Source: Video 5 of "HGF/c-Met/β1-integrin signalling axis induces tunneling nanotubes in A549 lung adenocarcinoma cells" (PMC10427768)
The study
The authors culture A549 human lung adenocarcinoma cells, treat them with hepatocyte growth factor (HGF), and study tunneling nanotubes (TNTs): thin, F-actin-based extensions, not attached to the substratum, that connect distant cells. They test what HGF and related signalling do to TNTs, and whether TNTs carry cell contents.

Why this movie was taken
It is part of the live imaging of organelles and vesicles in HGF-treated cells. A549 cells were given HGF (100 ng/ml) for 24 h and loaded with DiO, a lipophilic dye (green), used here to label vesicles. No second dye was used. Single panel: DIC (grey) merged with DiO fluorescence. The caption gives 10 min between frames (the methods give 30 s to 2 min for live imaging in general); 28 frames, no clock printed. The caption gives a 20 µm scale bar, but none is visible in the frames supplied. Which of the two live-imaging microscopes was used is not stated.

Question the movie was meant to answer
Does DiO-labelled material move between cells, and if so, where and in which direction?

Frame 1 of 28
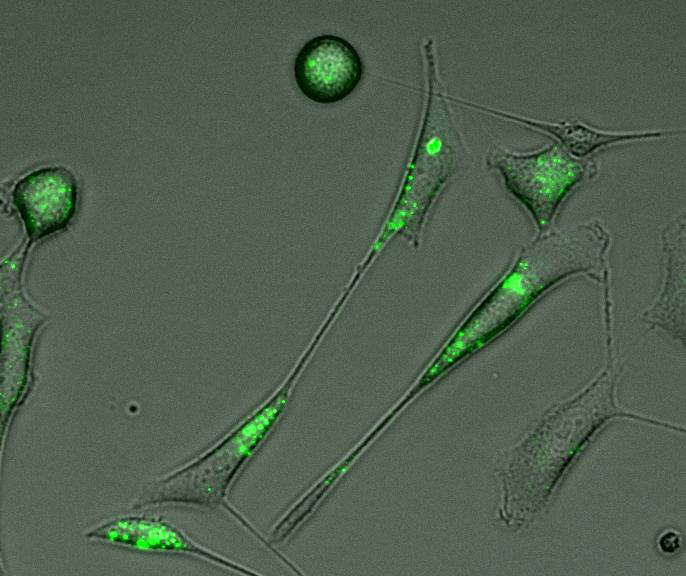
These A549 carcinoma cells have had 24 h of HGF, which activates the receptor MET; in many epithelial cells this loosens junctions and drives scattering and motility. That fits the scene: most cells stand apart, drawn out into spindles with long tails, and several remain joined by thin processes. A TNT is an F-actin-based bridge held above the substratum, through which motors may carry vesicles if the ends are open. DIC shows neither actin, attachment nor open ends, so some of these links could be retraction tails or remnants of division.

DiO inserts into membranes and, once internalised, marks mainly endosomes and lysosomes, probably the puncta clustered beside the nuclei here. Loading is uneven: some cells are packed with labelled vesicles, while the lower right cell has few, making it a sensitive potential recipient. A thin link joins it to the heavily loaded spindle cell above.

The clearest test is the long bridge between two loaded cells at the centre-left. Vesicles crowd toward it from both cell bodies, and the upper cell also holds one large, bright DiO body beyond its nucleus, but the bridge shows no clear cargo yet. With both ends labelled by one dye, only following individual vesicles can reveal transfer and its direction.

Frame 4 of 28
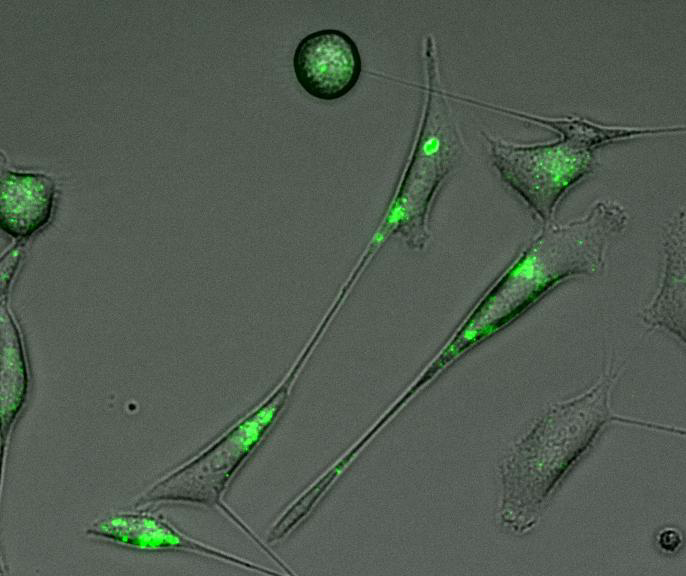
The link between the heavily loaded spindle cell and the sparsely labelled lower right cell breaks or lets go within the first 10 minutes, closing that transfer route early. The lower right cell is left with a dark knob and a few short fibres at its tip, as expected if the strand recoiled toward it under tension, so a simple shift out of focus is unlikely. The spindle cell meanwhile pushes out a ruffled front near where the link was attached, probably through MET-driven, Rac-dependent actin assembly, and its movement may have strained the link. The lower right cell still holds only two or three DiO puncta, giving no sign that it received cargo beforehand.

The long bridge persists. In its upper cell, vesicles that were strung along one side gather into a compact cluster at the neck, with a few at the bridge mouth, while the large DiO body stays beyond the nucleus. Dynein-driven transport toward the centrosome could produce this clustering, so it need not mean export. No vesicle is clearly seen crossing, but 10-minute sampling could miss a rapid passage.

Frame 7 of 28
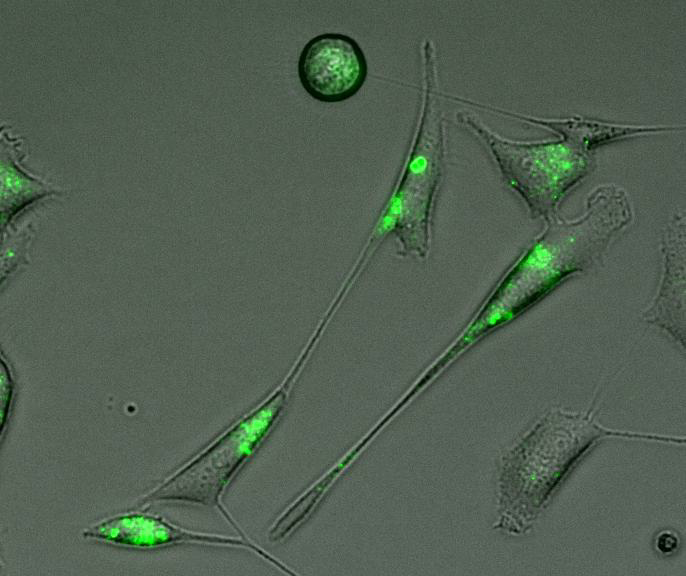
The upper cell of the long bridge sends DiO-labelled cargo into the bridge, the first clear entry so far. A bright vesicle at the mouth at 30 minutes stands well inside the bridge, about a quarter of the way along, at 40 minutes, then is gone from the bridge at the next time point, as a bright body appears at the neck. It may have turned back, as cargo carried by opposing motors often does, or crossed unseen. The lower cell's crowded labelled vesicles would hide an arrival, so entry is shown but transfer is not.

The large DiO body moves toward the bridge more steadily, but the nucleus moves with it and the body stays on the far side. It is probably a large endosome or lysosome carried along as the cell shifts its contents, so its movement need not report transport of its own.

The upper right cell extends a narrow protrusion toward this cell, consistent with HGF-driven motility, without visible contact. The lower right cell retains a faint strand toward the cell at the right edge, but still gains no obvious DiO.

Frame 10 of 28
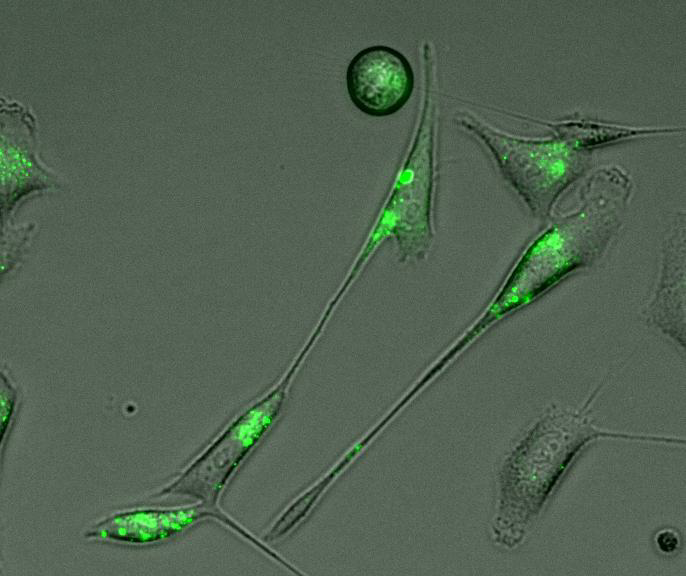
The upper cell keeps feeding its end of the long bridge: the DiO vesicles packed at the neck loosen, and by the end a trail of small, faint ones tapers into the bridge mouth. None can be followed to the lower cell, so this still shows entry without delivery. The large DiO body creeps closer to the neck together with the nucleus and stays on its far side, so movement of the whole cell interior explains it better than a motor run.

The rounded cell, which has stayed in one place, starts moving toward the upper cell and speeds up, along the line of a thin thread that crosses that cell's tail to the thin cell beyond. Such a sphere could be a mitotic cell or one that has let go of the substratum. Tension in the thread may reel it in, though fluid drift could contribute.

The heavily loaded lower left cell and the bridge's lower cell draw together as their long tails zip into one shared process, bringing the fork up to the two bodies. The lower left cell's vesicles spread toward that contact. The lower cell's few basal puncta include one already present, so they do not show transfer.

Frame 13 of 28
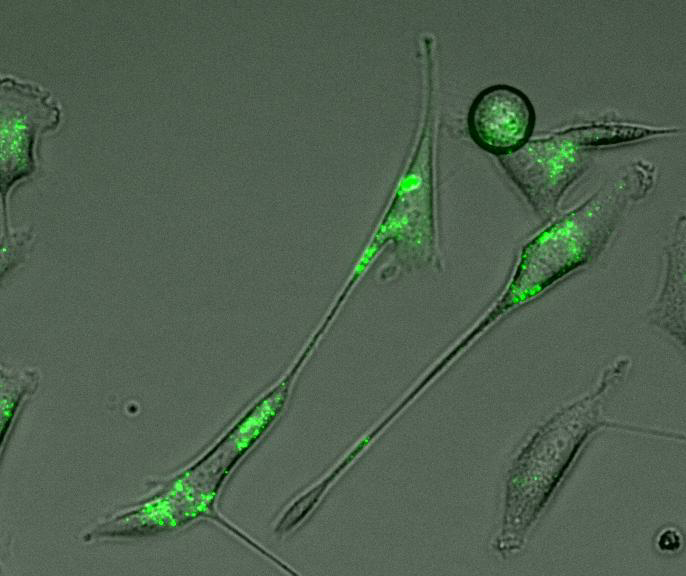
The bridge's upper cell moves a column of DiO vesicles into the bridge mouth. The front advances over the first 20 minutes, then stalls as the column condenses into a tight group. Motors probably carry them in until the narrowing process jams, and delivery to the lower cell is still not visible. The large DiO body stretches but stays on the far side of the nucleus.

The clearest redistribution happens by direct contact. The lower left cell's vesicles reach the junction, pour through it into the base of the bridge's lower cell, and the boundary between the two bodies disappears. The base gains DiO signal several tens of minutes before any bridge cargo could account for it, while the lower left body loses a comparable amount. A moving load with no remaining border favours fusion, or the rejoining of two incompletely divided cells that share a tail. Close overlap is less likely but cannot be excluded in DIC.

The rounded cell passes over the upper cell's tail and slows against the upper right cell, without visibly dragging the tail, so it probably lies above it. The lower right cell's faint strand gives way to a thick, ruffle-tipped protrusion, probably actin-driven, yet the cell gains no clear DiO.

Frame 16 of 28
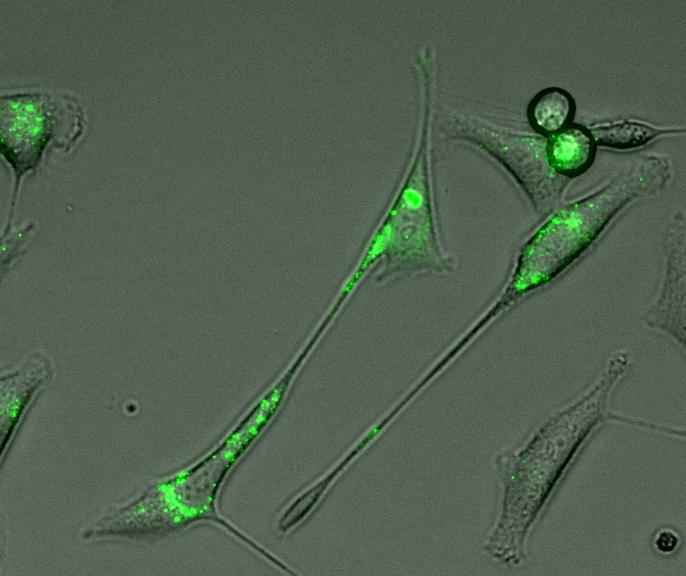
The rounded cell divides, so its sphere shape and weak attachment belong to mitosis. It elongates within 10 minutes, probably in anaphase, then is deeply furrowed with a blebbing outer pole 10 minutes later, and ends as two round daughters. Actomyosin at the equator probably drives the cleavage. The lower daughter looks far richer in DiO, but it now covers the upper right cell's vesicle cluster, so the difference may be overlap, not unequal inheritance. If an intercellular bridge persists between the daughters, it would arise from division, unlike a newly grown TNT.

The former lower left cell is now a vesicle-poor tip of one shared outline: nearly all its DiO load has moved up beside a single clear, probably nuclear, zone in the bridge's lower cell. That supports fusion or rejoining over simple overlap.

The upper right cell spreads its protrusion toward the bridge's upper cell, with vesicles entering its base. In the long bridge, the column's front gains a little ground without visible delivery. The lower right cell still gains no clear DiO, and keeps both its ruffle-tipped protrusion and the separate long process toward the right edge.

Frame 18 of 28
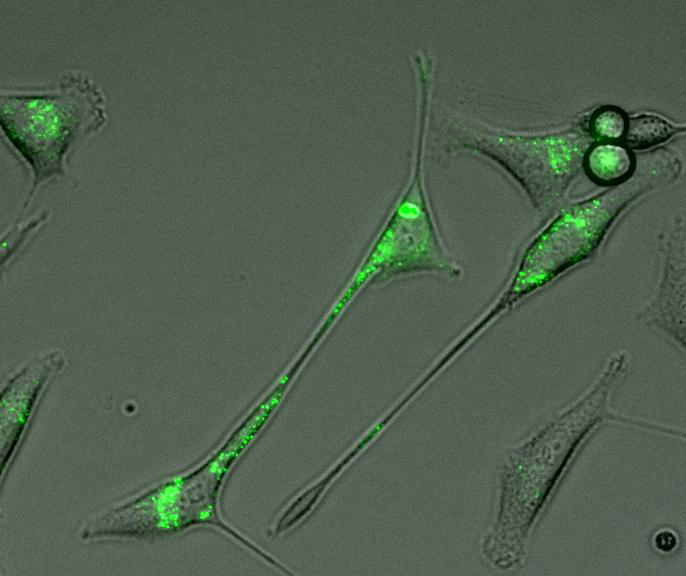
The long bridge now carries DiO-labelled vesicles inward from both ends. The upper cell's column loosens into a string and pushes deeper over both steps, while the lower cell's vesicles line up along its tapering neck and edge upward. By the end a close pair of bright vesicles stands clear of the lower cell's group, at its mouth of the bridge. The unlabelled gap between the two fronts shrinks by about 40%. Opposing motor transport from each cell is a likely cause, but nothing has crossed yet, so this supports two-way entry, not exchange. The large DiO body flattens across the upper cell without leaving the far side of the nucleus.

The daughters shift off the upper right cell and uncover its own vesicle cluster, so part of the lower daughter's earlier brightness was overlap. That daughter is still larger and about twice as bright as its sister, which suggests some unequal inheritance, though cell height and focus also affect the signal. Both remain round, so respreading has not begun.

The spindle cell's tail cargo barely advances, and the lower right cell still gains no clear DiO.

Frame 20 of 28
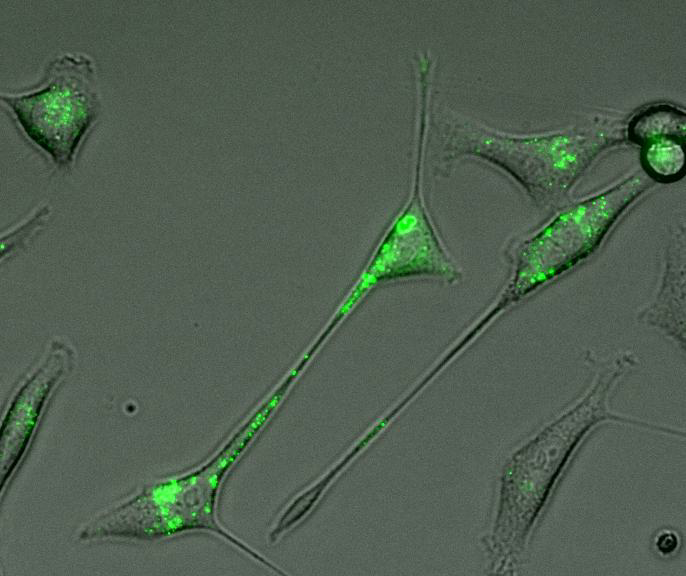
The lower cell of the long bridge sends two vesicles out ahead of its group while the upper cell loses ground. The close DiO pair at the lower mouth advances together in the first 10 minutes, then the two spots separate, the leading one moving into the formerly clear middle. The upper string stays more than 40% of the remaining bridge away throughout and draws back to condense at its neck, so the pair most probably came from the lower cell. They are still in transit, and identity between frames is inferred. Such opposed movements suit cargo pulled by opposing motors. The large DiO body now looks ring-like, suggesting labelled membrane around a paler interior, perhaps a swollen endolysosome.

The upper left cell loses its thin strand to the process below within 10 minutes and shortens its tail, probably by actomyosin contraction.

The daughters move away from the upper right cell. The upper one merges in outline with the thin cell, through overlap or close contact, while the lower stays round. The upper right cell keeps an arm toward them, with a few vesicles inside, but shows no handover. The lower right cell still gains no clear DiO.

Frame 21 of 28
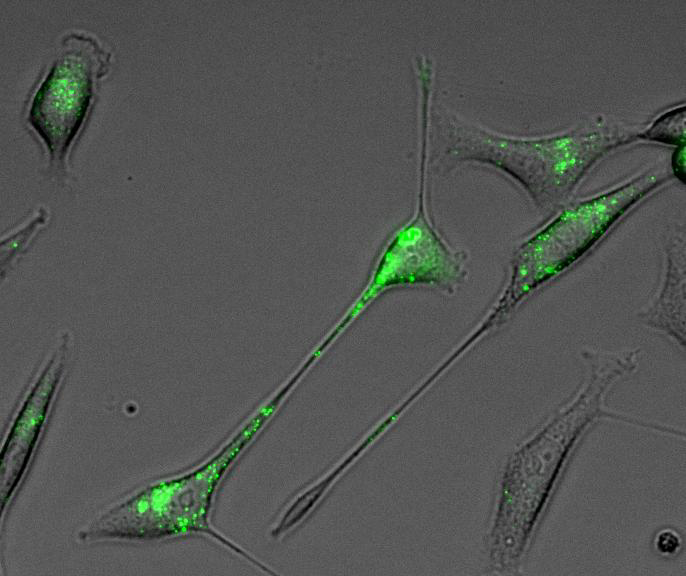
The two vesicles in transit pass on along the long bridge toward the upper cell. The leading DiO spot advances modestly, and the trailing one is gone from its old place, leaving a close doublet near mid-bridge. The trailing vesicle therefore probably caught up, although it could instead have slipped back to the lower group. The bridge swings sideways and its lower end shifts slightly the other way, so bridge movement does not explain the advance. The lower cell's remaining group meanwhile draws back and condenses. The upper cell's vesicles spread from their tight column into a looser string that reaches further down, with faint spots toward the doublet. Motors pulling in both directions, with pauses, would suit this; delivery has not yet happened. The large DiO body remains in place.

The upper left cell loses its side process and narrows behind a ruffled front, probably through rear actomyosin contraction and Rac-driven protrusion.

Beside the upper right cell, the upper daughter (or the thin cell it overlaps) tapers to a point meeting that cell's arm, possibly early respreading. No clear DiO cargo crosses this contact. The lower daughter stays round as it leaves the field. The lower right cell keeps its long process without clear DiO gain.

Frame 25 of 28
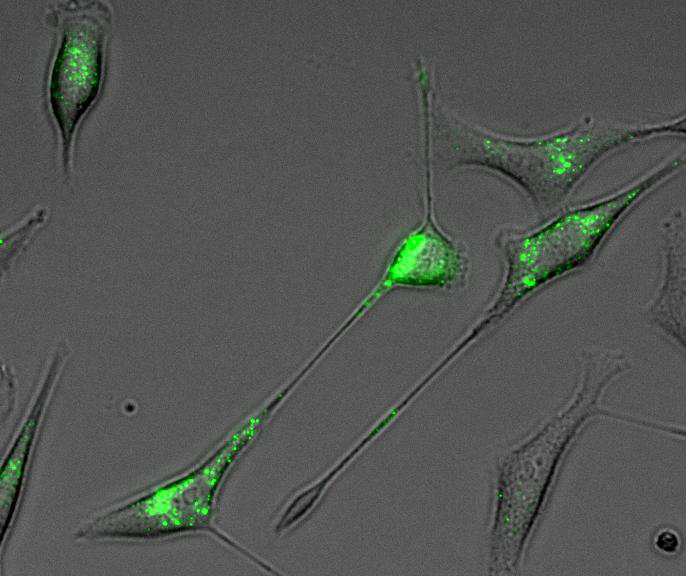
The long bridge gives the best evidence so far of delivery, from the lower cell to the upper. The mid-bridge DiO doublet, which can be traced back through successive frames to the lower mouth, moves further up within 10 minutes. At the next time point two spots of similar total brightness sit at the end of the upper cell's string, and the whole string then draws back toward that cell. Identity is inferred across 10-minute gaps, so this is probable handover, not watched continuously. The doublet covers only about two fifths of the bridge in 40 minutes, far slower than usual motor runs, so frequent pauses or slow drag with retreating actin and membrane are likely. The lower cell's group stays in its neck, with one faint vesicle at the mouth, and the bridge persists.

The upper cell body also becomes more compact, probably through actomyosin contraction. Its large DiO body loses its ring-like look and blends with the vesicles along the bridge side, through clustering, overlap or fusion; greater cell thickness could add to the brightness.

The spindle cell draws its once-broad front further into a thin process and raises a ruffle toward the upper cell without touching it, a change of polarity. The upper left cell advances, drawing its rear into a thin tail. The lower right cell still gains no clear DiO.

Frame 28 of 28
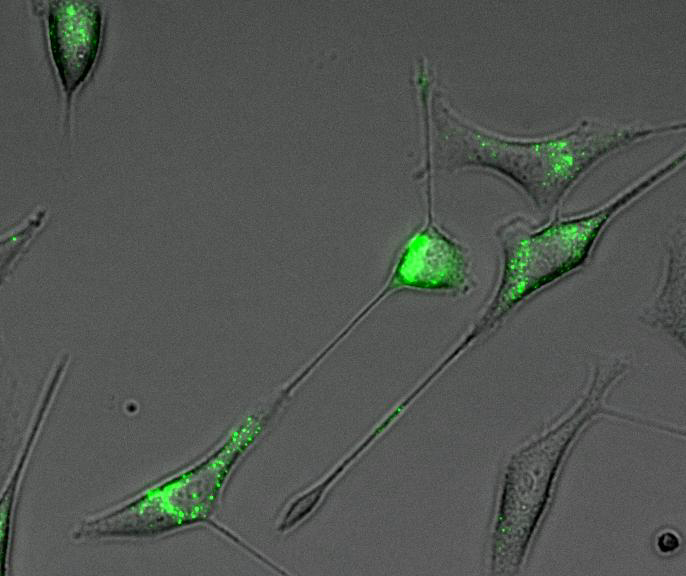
The long bridge ends the movie connected but empty of visible DiO cargo. The upper cell draws its vesicle string back to the neck within 10 minutes, leaves a last bright group at the mouth, then clears that too. The vesicles that had come up from the lower cell were at the end of this string, so they probably finish inside the upper cell. The lower cell's foremost faint vesicle slips back toward its own group, which stays in a broader neck. Cargo thus withdraws to both sides at once. Retrograde transport, probably by dynein in each cell, could explain this, as could drag by the contracting upper cell; vesicles could also leave focus.

A short, thin link emerges where the upper right cell and spindle cell touch: the upper right cell's broad lobe narrows to a point as the two separate. Separation of touching cells is one recognised way that TNTs form (PMC13237313), but this could be a retraction fibre, and no DiO enters it. The spindle cell spreads its vesicles along the side facing its tail, whose own cargo barely moves. The lower right cell finishes without clear DiO gain.

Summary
HGF-treated A549 cells behave as motile, scattered cells, consistent with MET signalling. They move labelled vesicles, probably endosomes and lysosomes, through long processes. A link between the spindle cell and the sparsely labelled lower right cell is lost by 10 min. The long bridge persists for all 270 min. Its upper cell first sends in a vesicle at about 40 min, then a column from about 100 to 120 min. By 170 min cargo is entering from both ends. Two vesicles then leave the lower cell's group, pass the middle at about 200 to 210 min, and meet the upper string at about 220 min. That string withdraws into the upper cell, and the bridge is clear of visible cargo by 270 min. Meanwhile the lower left cell joins the bridge's lower cell by about 120 min, and a rounded mitotic cell divides by 150 min. As the bridge empties, its upper cell contracts into a compact body but stays connected.

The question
Probably yes, by two routes. Along the long bridge, DiO vesicles move downward from the upper cell (frames 5, 10 to 13, 16 to 18), but none of these is seen to arrive. A pair moving upward from the lower cell can be traced frame by frame (18 to 23) to the upper string, which then retreats into the upper cell (24 to 28). This is the best case for delivery, lower to upper, but its identity is inferred across 10-minute gaps and both cells carry the same dye. At the lower contact, nearly all of the lower left cell's DiO moves into the bridge's lower cell (frames 10 to 16), probably by fusion, which is not TNT transfer. The lower right cell, a sensitive recipient, gains no clear DiO. DIC cannot show that the bridge is an actin-based, unattached TNT.

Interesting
1. The lower left cell and the bridge's lower cell first zip their tails together, then lose their boundary, pool their vesicles, and share one outline with only one obvious clear, probably nuclear, zone. Fusion, rejoining of incompletely divided cells, or engulfment could do this. Confidence is moderate that contents merged, low in how. Differently coloured cytosolic and nuclear reporters with z-stacks would tell.

2. Cargo drifts slowly in two processes. The pair takes about 40 min to cover two fifths of the long bridge, and the spindle cell's tail cargo creeps toward the cell body throughout, its distance from the tail tip growing about 1.8-fold, mostly by 200 min. Stop-and-go motors, slow cytoskeletal flow or stretching could do this. Confidence is high in the tail motion, moderate in the pair's track, low in the cause. Faster imaging with substrate beads, labelled microtubules, and dynein or myosin inhibition would separate these.

3. The daughter cells differ about twofold in DiO brightness, even after overlap is partly removed (frame 18). Unequal lysosome inheritance could make cells differ as donors. Confidence is low, because height and focus differ. Three-dimensional imaging of many divisions with LAMP1 and DiO would test it.

